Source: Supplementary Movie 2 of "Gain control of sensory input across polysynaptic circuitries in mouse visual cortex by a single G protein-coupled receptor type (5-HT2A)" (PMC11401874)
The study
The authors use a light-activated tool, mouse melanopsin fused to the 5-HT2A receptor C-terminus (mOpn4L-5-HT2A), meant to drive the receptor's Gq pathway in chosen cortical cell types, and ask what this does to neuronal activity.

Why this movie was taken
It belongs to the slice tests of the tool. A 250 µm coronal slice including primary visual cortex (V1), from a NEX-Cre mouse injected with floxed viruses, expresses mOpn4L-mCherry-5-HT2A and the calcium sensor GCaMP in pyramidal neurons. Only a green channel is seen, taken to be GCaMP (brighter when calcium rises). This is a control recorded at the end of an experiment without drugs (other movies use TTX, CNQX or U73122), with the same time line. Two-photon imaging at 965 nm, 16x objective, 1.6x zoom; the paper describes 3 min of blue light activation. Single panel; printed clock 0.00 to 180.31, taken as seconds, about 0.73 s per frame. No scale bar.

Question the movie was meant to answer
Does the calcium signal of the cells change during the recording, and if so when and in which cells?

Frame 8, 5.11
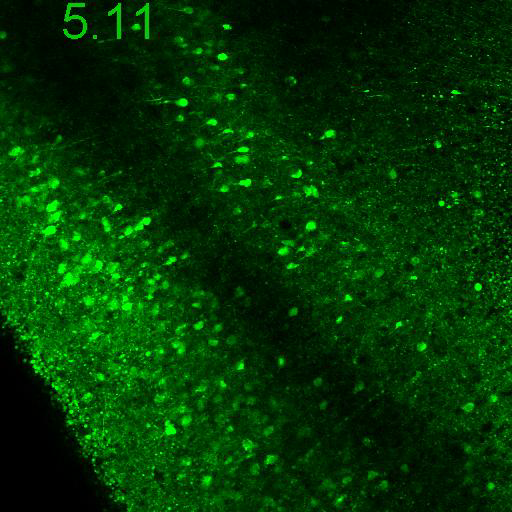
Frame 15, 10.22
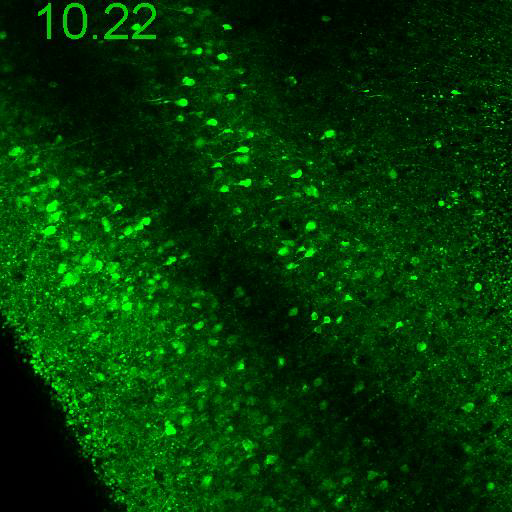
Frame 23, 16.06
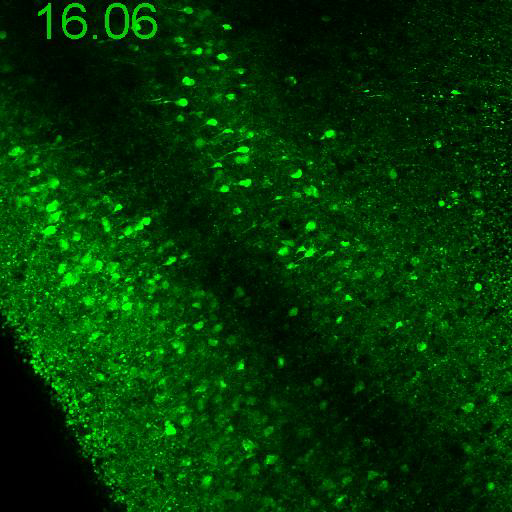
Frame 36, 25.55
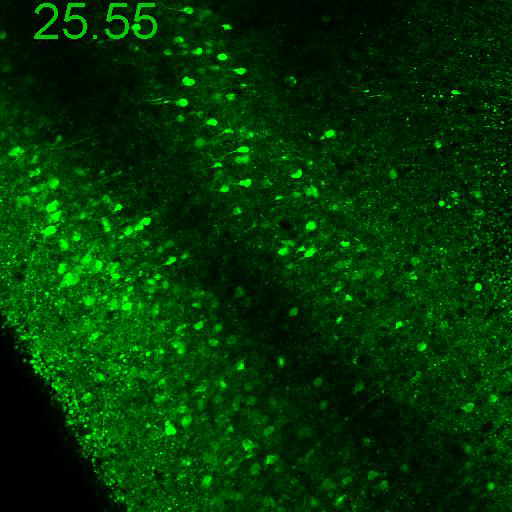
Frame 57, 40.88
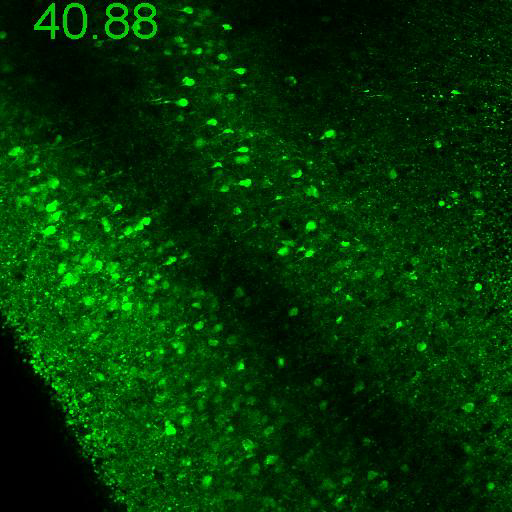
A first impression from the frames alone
A fifth of deep neurons share a slow calcium rise locked to the start of the recording. Frames and earlier measurements: deep cells rise between 2 and 10 s, mostly without lighting up together, peak near 10 s about 70% above start, and sink to about 20% by 58 s. The same early-rise test found 43 of 398 sites here against 9 and 5 at later times. It found 11 of 334 with TTX and CNQX, none of 410 with TTX, CNQX and U73122, and with U73122 alone no more than at later times. Established: melanopsin fusions can couple to Gq, and a preprint reports two-photon activation of melanopsin in cultured cells. Inference: the 965 nm scan or the start of blue light triggers a phospholipase C-dependent response, part of which needs no spikes. If the scan itself does this, two-photon imaging is not a neutral readout of this tool. Each condition is a single movie of a different field.

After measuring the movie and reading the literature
Imaging start triggers calcium in deep neurons
Over the first seconds of this recording, 28 of 130 bright deep-band cells in one brain slice brighten and most dim again; this is the light-driven receptor response that the paper itself plots and counts, and its deep position fits where the light-sensitive receptor is most strongly expressed.

What cannot be settled comes first. No movie shows a slice without the receptor, a dark baseline or a change of scan power, so the trigger and the pathway are not tested in these pixels.

The calcium rise itself is seen. In this drug-free slice, 32 of 659 sites brighten at the start, against a mean of 2.0 and at most 4 in 26 later windows. Drift is 0.1 pixel or less and no frames repeat. Half-rise falls between 3.6 and 10.8 s, the median peak is 77% above start, and the mean is 13% above start at 58 s. "Slow" is partly an average of staggered quick steps. "A fifth" holds for bright deep-band cells, 28 of 130; without the brightness cut it is 25 of 178.

The rise is also present in Control_Start (15 of 357) and with TTX and CNQX (11 of 535). It is not above later rates with U73122 (3 of 512) and absent with all three drugs (0 of 604). Against a clean drug story: TTX+CNQX differs from U73122 alone only at p = 0.057, a background-subtracted test finds 2 of 607 sites in the triple-drug movie, of which one looks real, and that movie has no later events to prove its cells can respond. Each condition is one movie of a different field.

The paper reports all of this over several slices. Fig. 1h,i plots the rise and its loss with U73122, Methods measure it 7.2-7.9 s after recording onset and define light-activated cells by the first 20 s, and Extended Data Fig. 1 shows an example and fractions. Extended Data Fig. 2d names the 965 nm laser as the stimulus in HEK cells. That scanning drives the tool is therefore in print for HEK cells and most likely the design in slices; the words "blue light" in the Fig. 1h legend leave doubt. A preprint shows 900-1000 nm pulses activating melanopsin.

What the paper does not count is position. Responders here are 28 of 130 bright deep-band cells against 2 of 248 superficial ones, and lie in one band in the two other responding movies. But Fig. 1g and Extended Data Fig. 3 show the construct strongest in a deep band, and the authors concede that its expression does not follow the natural layers. Expression is the plain explanation, perhaps with higher excitability of deep cells, which are also more active later. Receptor signal per cell would decide it. The finding is real but ordinary.

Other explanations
1. A separate blue light at recording start (about 20%). For: Fig. 1h legend. Against: the slice Methods passage names no blue source and the HEK figure labels the 965 nm laser as the light. Untested. Still receptor-driven.
2. Heating or receptor-independent photostimulation by the scan (about 10%). For: no receptor-negative control. Against: bright superficial cells under the same scan respond in 2/248, no excess with U73122; but those cells may also be less excitable.
3. Laser ramp, focus settling or baseline artefact (<3%). For: frame 1 has a dark top. Against: frames 2-4 baseline, drift 0.1 px or less, 0 falls.
4. Chance spontaneous activity (<3%). Against: 0 of 26 later windows reach the start count in each of three movies.
5. Deep cells simply more excitable (about 25% as a contributor to the band difference). For: later activity 10/178 deep vs 2/294 superficial here, 10/115 vs 3/187 in the two bands of Control_Start.

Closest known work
PMC11401874 (source, opened): nearest; same response, timing, drugs, and 965 nm as stimulus in HEK cells. Left as new: only the count by band in the movies.
PMC11974792 (opened, passages): two-photon activation of melanopsin with 900-1000 nm, calcium rise in HEK293T cells; differs in cell type, unfused melanopsin, red dye.
PMC6376006 CaMello-5HT2A (opened, passages): melanopsin activation and GCaMP6m readout with the same laser lines, in cortical slice cultures and V1; differs in one-photon light and fused sensor.
PMC12831606 (search abstract only): imaging laser excites opsins in all-optical work; differs in opsin and in vivo setting.
PMC5778113 (search abstract only): native 5-HT2A/Gq excites subsets of pyramidal neurons in prefrontal cortex; differs in native receptor and method.

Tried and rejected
Drift, duplicates, saturation and the frame 1 ramp do not explain the rise. Bright background hiding superficial responses: a background-subtracted absolute test gives the same split. Dead sensor under U73122: rejected for U73122 alone (events in later windows), not testable for the triple-drug movie. Two triple-drug sites passing the subtracted test were inspected: one real-looking, near-saturated step, one background effect. Brightness difference between bands in Control_Start: medians 62 and 64, so not the cause there. Receptor signal per cell could not be measured: figures are view-only and movies have no red channel. My site count (659) differs from the first reader's (398) because detection differs.

